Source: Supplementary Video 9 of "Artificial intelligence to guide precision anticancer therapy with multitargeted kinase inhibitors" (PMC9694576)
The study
The authors use a graph-based deep learning system, CancerOmicsNet, to predict how cancer cell lines respond to kinase inhibitors, and test selected predictions by counting live cells over time in breast, pancreatic and prostate cancer lines.

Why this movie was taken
It is the vehicle (DMSO, no drug) control for HCC70, a human triple-negative breast cancer line, to be compared with HCC70 treated with GW2580 or PI-103. Cells carry a lentiviral red nuclear label (Incucyte Nuclight Red); red nuclei are counted to give cell number. The red signal is overlaid on a grey transmitted-light image. Cells were seeded at 5000 per well in 384-well plates, left overnight, then treated and imaged on an IncuCyte S3 with a 10x objective. Single panel; the printed clock runs from 0d 0h to 3d 0h, about 2 h per frame (inferred from the frame count). Scale bar 400 µm; field 1.75 x 1.29 mm. The frames do not name the cell line or treatment; these come from the caption.

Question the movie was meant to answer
How do the number, arrangement and appearance of HCC70 cells change, if at all, over three days without drug?

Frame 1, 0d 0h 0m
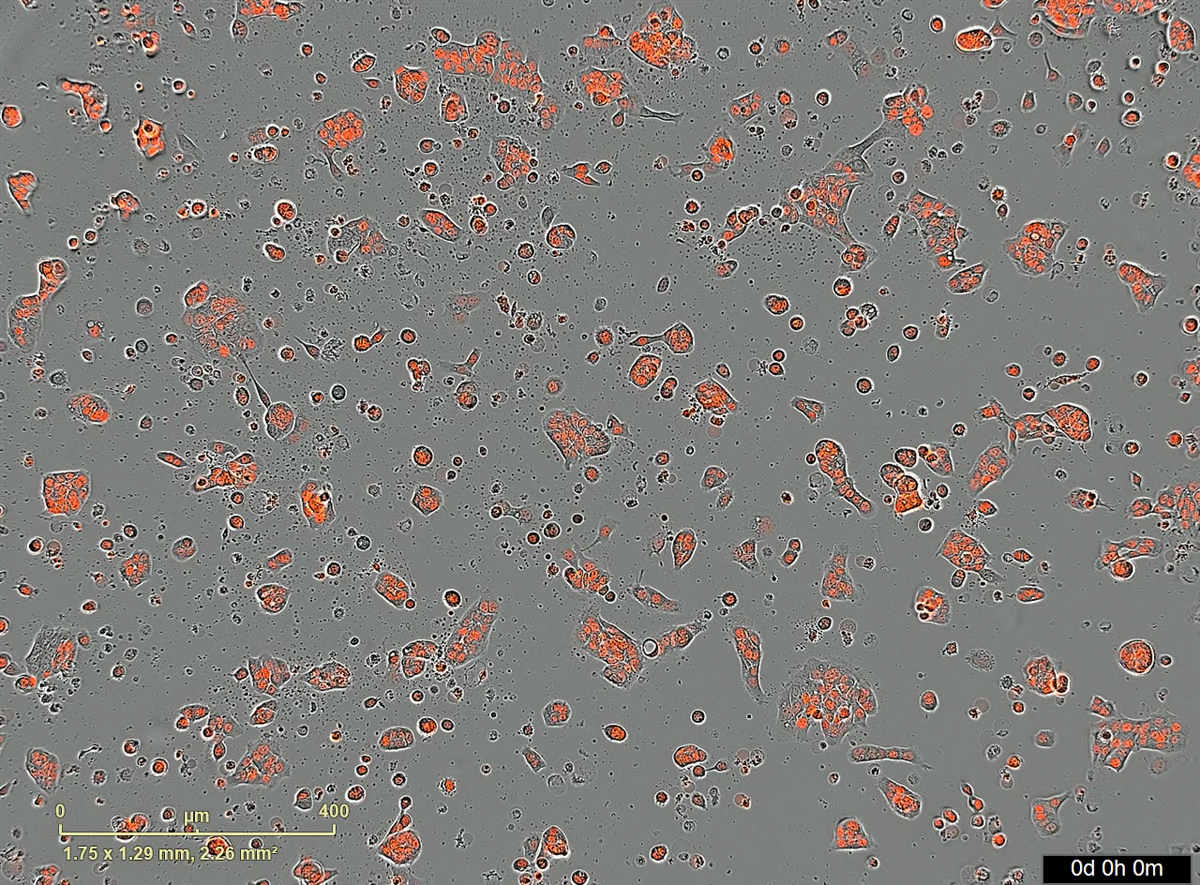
HCC70 is an epithelial, basal-like triple-negative breast cancer line. Its cells grip the plastic through integrin adhesions and hold one another through cadherin junctions, so they normally grow as cohesive islands that enlarge by division and by capturing neighbours. In other work the line lacks PTEN, which leaves PI3K signalling poorly restrained. This makes the comparison with PI-103, a PI3K/mTOR inhibitor, pointed, whereas GW2580 chiefly targets CSF1R. Here the cells receive only DMSO, so the movie sets the baseline for growth and survival. Nuclight Red accumulates in nuclei and gives a cell count, but it does not report cell-cycle stage or death.

After a night of attachment, the population is sparse and only partly settled. Islands of a few to a few dozen cells already pack their labelled nuclei together; some have flattened with thin margins, and a few are joined by stretched cellular bridges, suggesting adhesion and traction. Between them, many single cells remain round and refractile. Some are probably still spreading, others dividing, dying or loosely attached, which one frame cannot separate. Unlabelled shrunken bodies and granular fragments probably come from cells that did not survive handling and plating, before any effect of treatment. Most of the surface is still bare, leaving room to spread and proliferate.

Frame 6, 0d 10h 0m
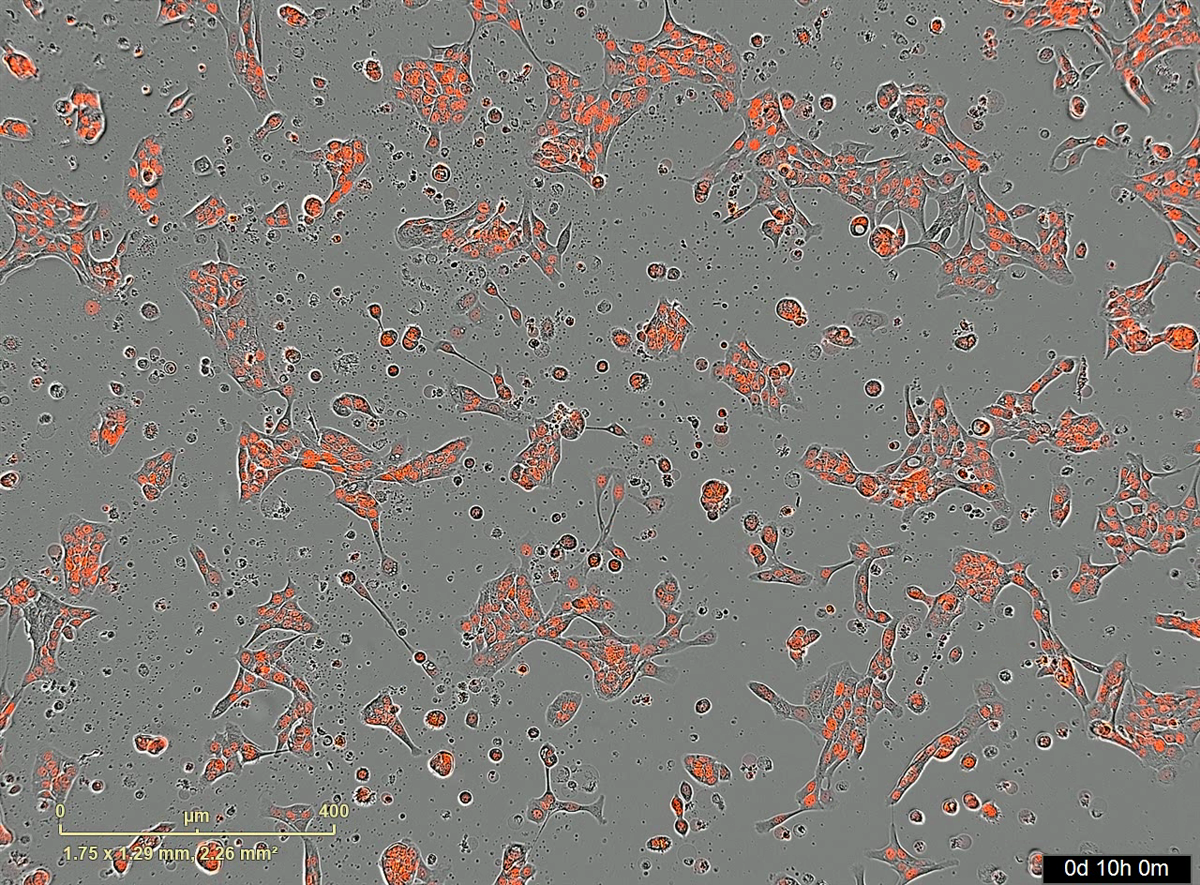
The HCC70 cells are now gathering into larger multicellular groups, mainly by spreading, crawling and capturing one another. Neighbouring islands fuse into elongated, branching sheets, and fewer round single cells lie between them. Assembly starts quickly: left of centre, separate clusters join within about four hours, and the combined group then lengthens. The larger island above first connects to it by a stretched process that thins to a thread; the island then extends the same way and by 10 h touches it through a narrow cellular link.

Probably Rac-driven protrusions find neighbours, cadherin junctions hold the contacts, and actomyosin pulls on them; the concave free edges strung between anchored corners fit such tension. The labelled nuclear area grows by about a fifth in these 10 h. With a doubling time near 50 h in other work (PMC7036777), division could supply part of that, but nuclei also flatten as cells spread, and regrouping this fast needs movement. Many cells that were round at the start were therefore probably still settling, though some remain round beside persistent debris, their viability unclear.

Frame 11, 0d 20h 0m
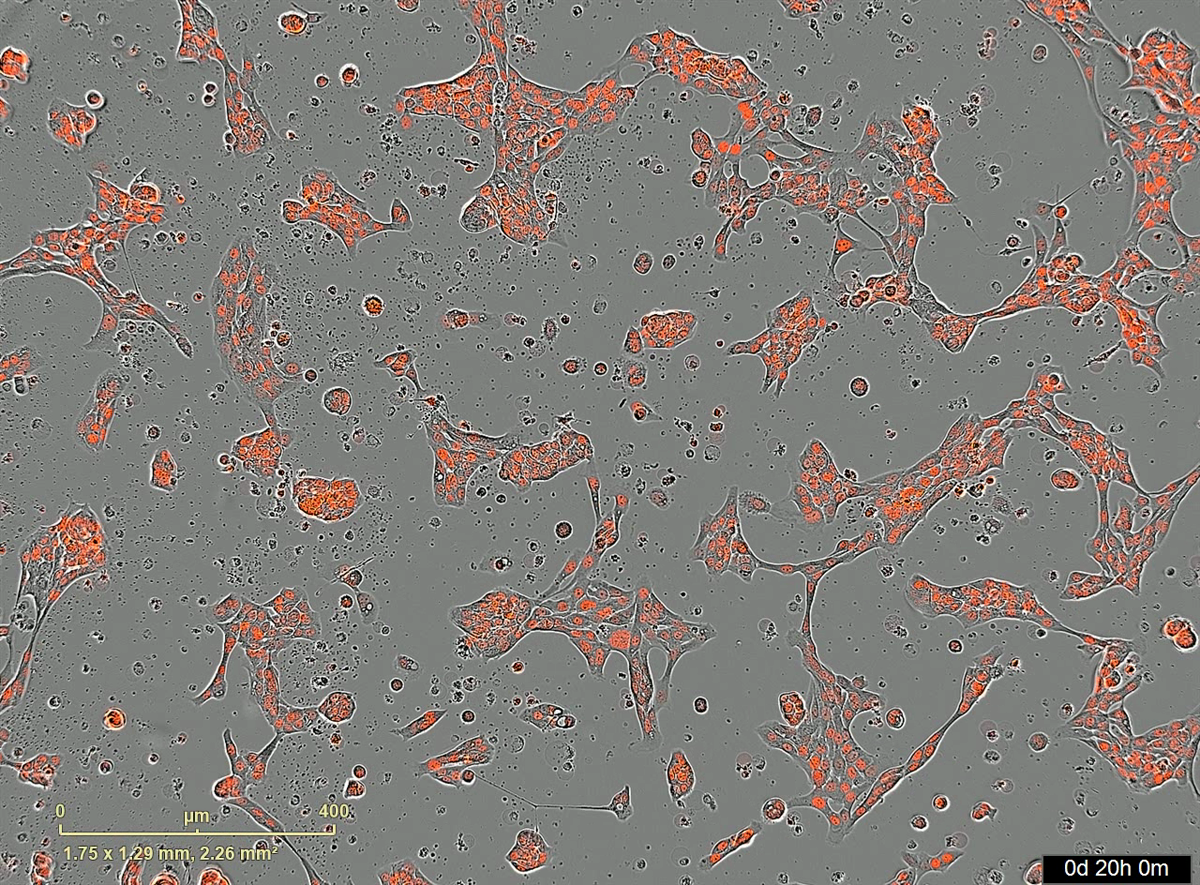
The HCC70 cells are now remodelling their islands into a network of cords, and their attachments prove reversible. At upper right, a broad sheet opens internal gaps and reaches the neighbouring island by about 14 h. The shared strand bows into a smooth arc and thins by 20 h, while an upper column lets go of the junction and shortens. Below, two islands tied only by a slender bridge from about 12 h widen it by 18 h and become one long band. A group beneath touches them at 12 h, has lost that contact by 14 h, and joins the band again by 20 h.

Left of centre, the group that fused earlier loses its side limb by 14 h. The limb joins the neighbouring cluster, and the remainder rounds up and splits into two compact clumps by 20 h, so that early fusion was not lasting.

Probably actomyosin tension pulls against cadherin junctions and integrin anchors: strong links tighten into cords, weak ones snap and recoil. Much surface stays bare, so rearrangement outpaces any visible growth; divisions cannot be resolved at this sampling.

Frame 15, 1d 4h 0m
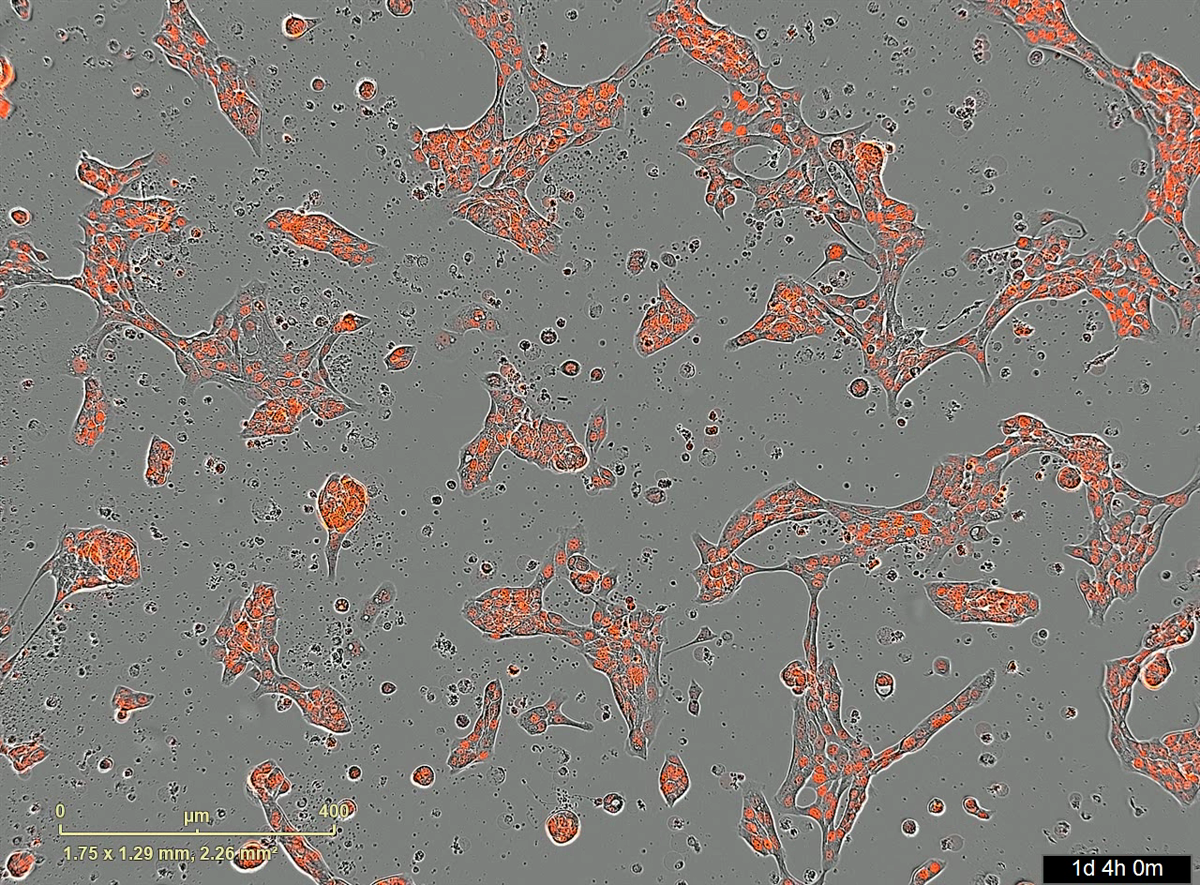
The HCC70 cells keep trading weak links for strong ones, and whole islands now change shape under the pull of new neighbours. On the left, a strand from the upper island reaches a long, flat sheet by 1d 0h. The sheet has already joined the compact clump beneath it, and within four more hours it shortens along its old axis and broadens across it. Its cells probably couple to the strand through cadherin junctions, so actomyosin tension redirects their traction and crawling.

Elsewhere, a small cell group stays tethered to the central cluster by a long thread until 1d 2h, then is free by 1d 4h. At lower right, an island loses its thin bridge and contracts into a smooth block, as expected when cell–cell tension outweighs outward anchorage. The densely packed clump left of centre instead sends out a tapered tail, so compaction has not ended its ability to adhere and protrude. Bare surface persists, and rearrangement still obscures any modest proliferation.

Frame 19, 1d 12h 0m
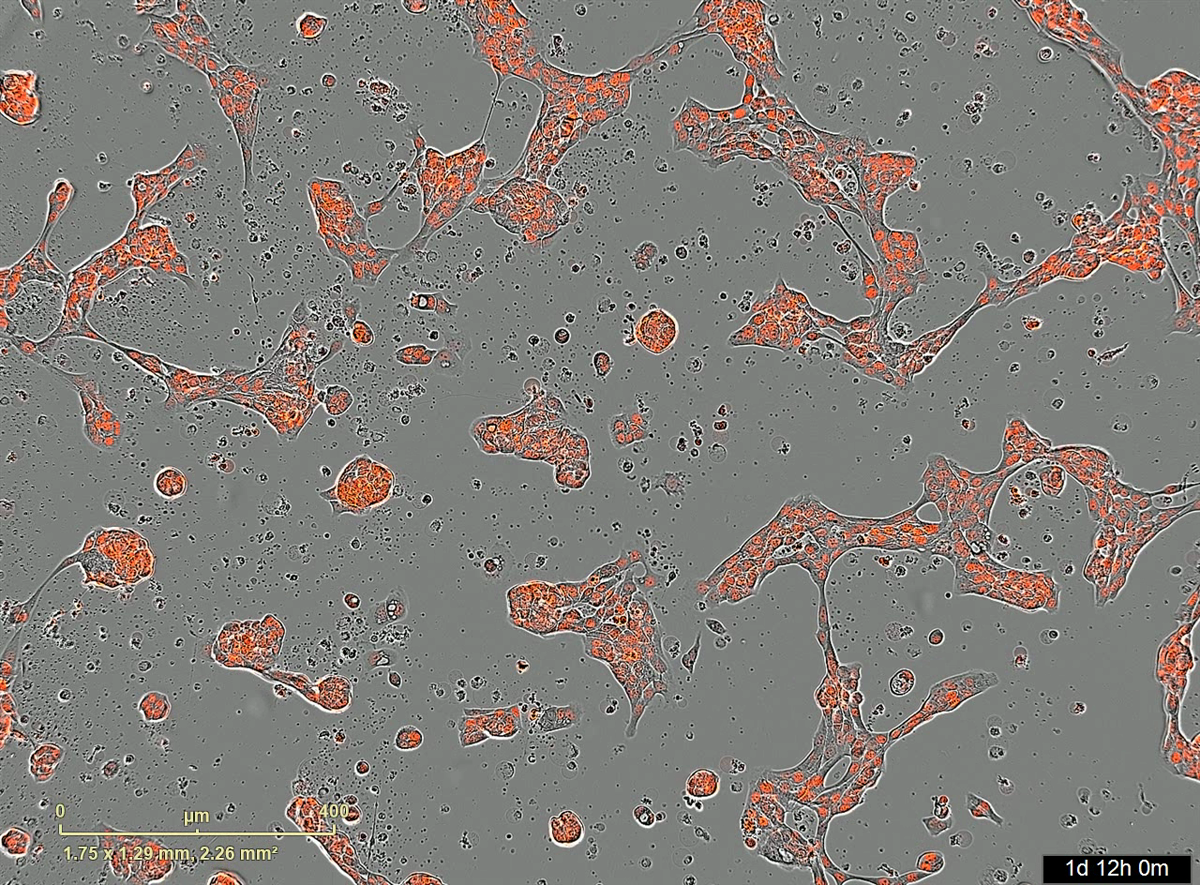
The HCC70 cells are sorting into two states: islands coupled to neighbours stay stretched as cords, while many isolated ones round into compact clusters. The small triangular island at mid-field becomes a nearly spherical clump by 1d 8h, and the clump left of centre withdraws its tail by 1d 6h, so that extension was brief. Probably cortical actomyosin and cadherin adhesion pull cells inward where no neighbour opposes them. Rounding is not final: a small island at left rounds by 1d 6h, re-extends by 1d 8h, then rounds again. It touches no neighbour while doing so, so substrate grip alone can reopen a clump.

Networked cells keep their tension. The flat left sheet narrows into a thicker, bowed cord by 1d 10h, and a gap in the upper-right sheet closes. The smooth block at lower right is captured by the band above by about 1d 8h and becomes its limb, while an upper-left island turns and links to the next group by 1d 12h. Denser packing hides any change in cell number, and compaction alone does not indicate death.

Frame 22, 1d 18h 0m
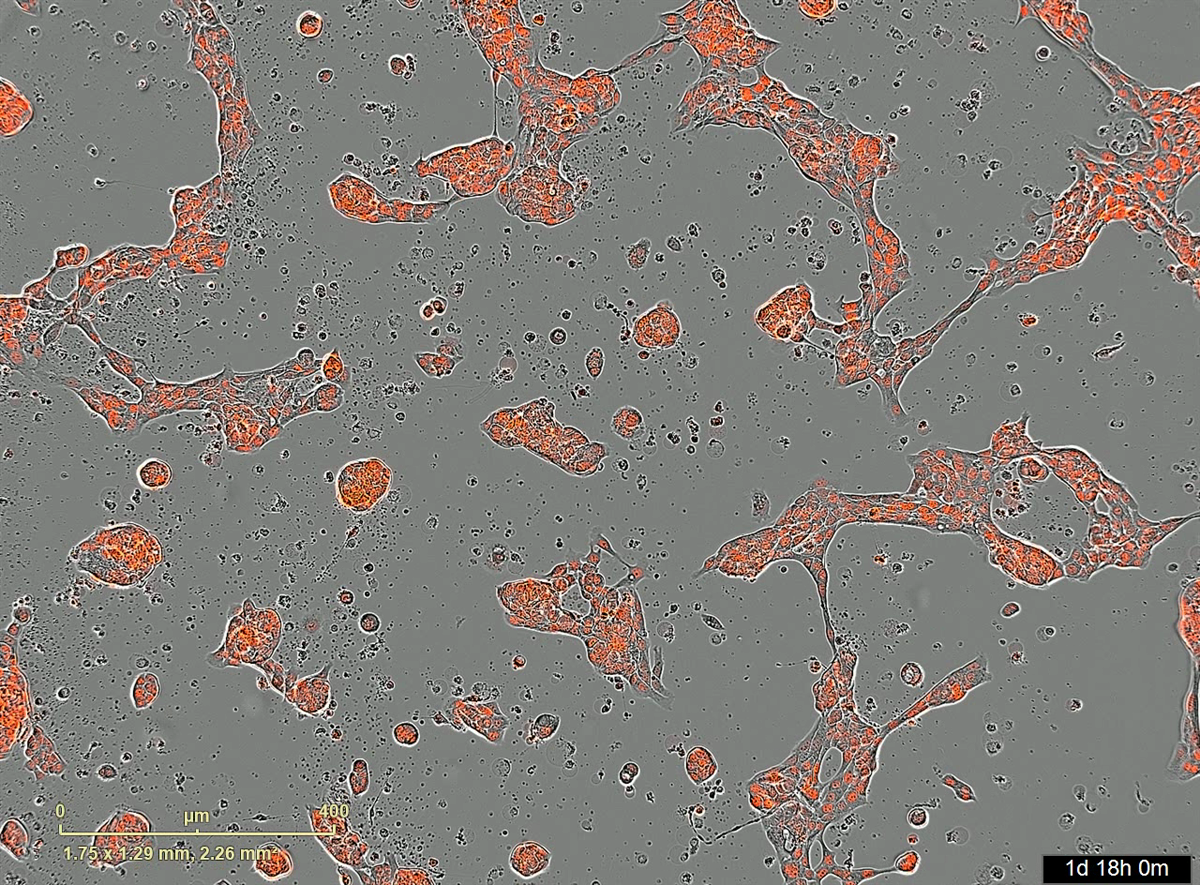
The HCC70 cells are closing their cords into longer chains and loops, so coupling still outweighs separation in the networked groups. The sheet hanging from the upper edge at left and the arm reaching up from the left network meet by about 1d 14h and form one continuous cord by 1d 16h; the left network also takes in a dangling limb. At right, the former smooth block extends toward the facing column and touches it by 1d 18h, enclosing bare plastic and debris. Probably protrusions make first contact, then cadherin junctions recruit neighbouring cells and spread the load.

Contact is not guaranteed. The junction below the upper-right sheet keeps a protrusion pointed at the island beneath, whose own spike appears at 1d 16h and is withdrawn by 1d 18h. The junction's left lobe compacts while still tethered, so weak coupling does not prevent rounding. The big lower-left clump loses its long process after 1d 16h and stays round, consistent with unopposed cortical tension, yet the small isolated island above it spreads again at 1d 14h before rounding. Any gain in cell number remains unresolved.

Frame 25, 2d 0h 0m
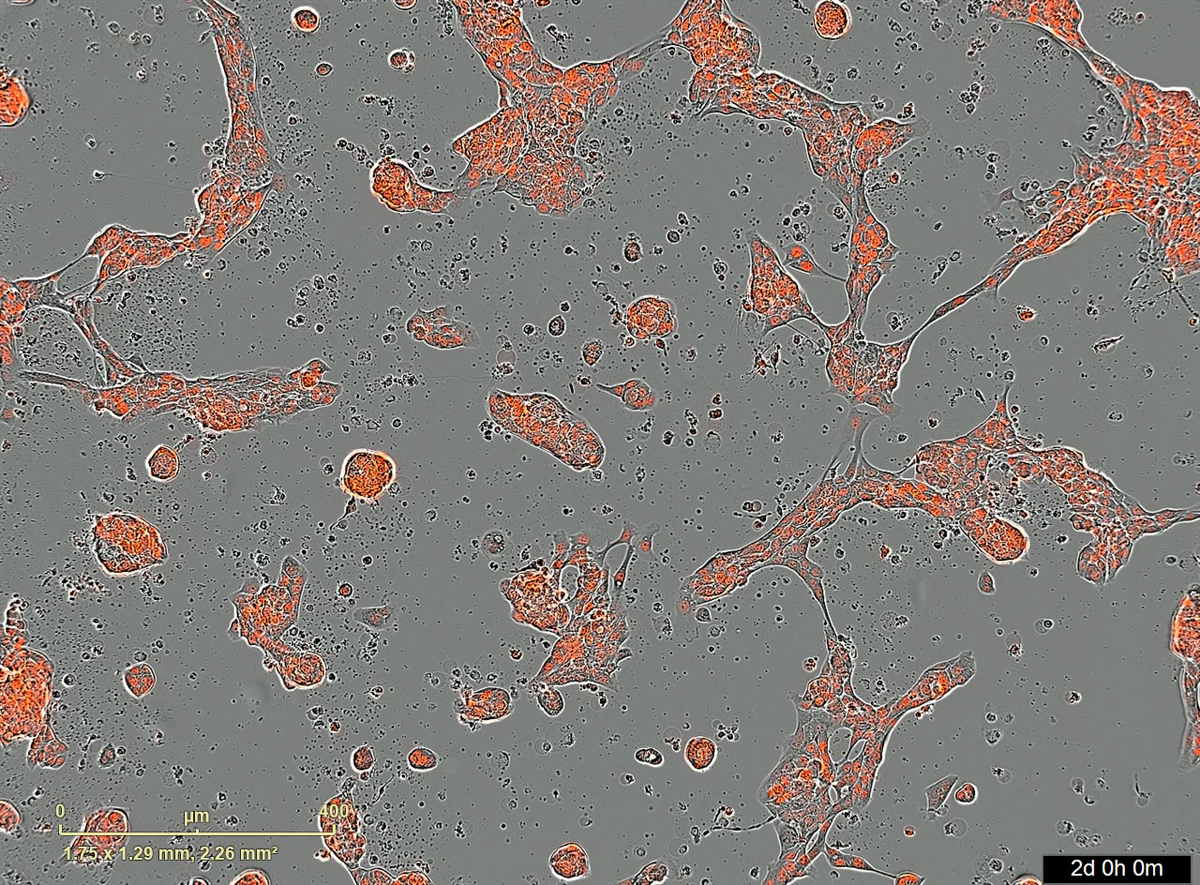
The HCC70 cells keep testing contacts, and a touch does not become a junction unless it takes load. The loop I described as closing at right was transient: by 1d 20h the former block has let go of the facing column, and it rounds into a dense clump still rooted in the band. Cortical tension and cell–cell adhesion probably overcame a contact too young to have matured cadherin junctions.

The spike that had withdrawn is replaced. The junction retracts its downward protrusion by 1d 22h, while cells of the band below push up, a labelled nucleus near the tip, until they reach or nearly touch the junction at 2d 0h. The junction's other strand pulls into a thin, straight cord, as tension would produce.

Rounding remains reversible: the tethered left lobe re-spreads into a triangle by 1d 22h, so it was viable. At upper centre, separate lobes fuse into one broad sheet. The right-hand sheet looks fuller, through inflow, division or both.

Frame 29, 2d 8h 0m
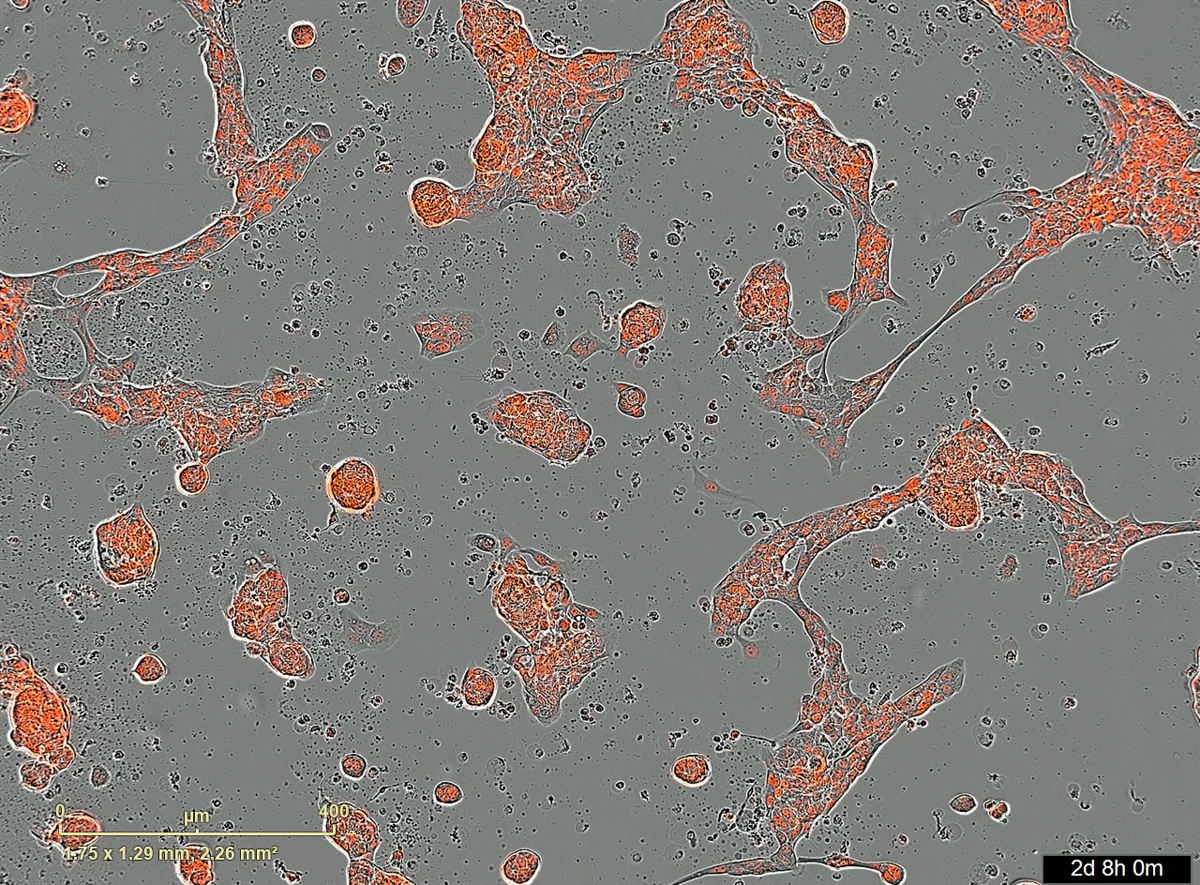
The HCC70 cells again fail to bridge the gap below the upper-right junction, and this time the front cell and its followers part ways. By 2d 2h the leading labelled cell lies flat on the plastic beside the band's upward process, joined to it only by thin membrane. The process bends over by 2d 4h and is gone by 2d 6h, while the leader stays spread and tied to the band by a slender trailing thread at 2d 8h. Its grip on the substrate probably outlasted the followers' advance, but its link to the band thinned without visibly snapping. The junction responds from its own side: by 2d 4h it sends down a new protrusion, which soon carries several nuclei, so collective crawling persists.

Where cells already share broad contact, adhesion wins. The clump rooted in the band folds against its neighbour, closing the gap into one dense mass by 2d 8h, and the lower-right network fills its internal holes. The left sheet extends a limb to a small round clump by 2d 6h, capturing it. Meanwhile the junction's left lobe rounds again. Redistribution still masks any net growth.

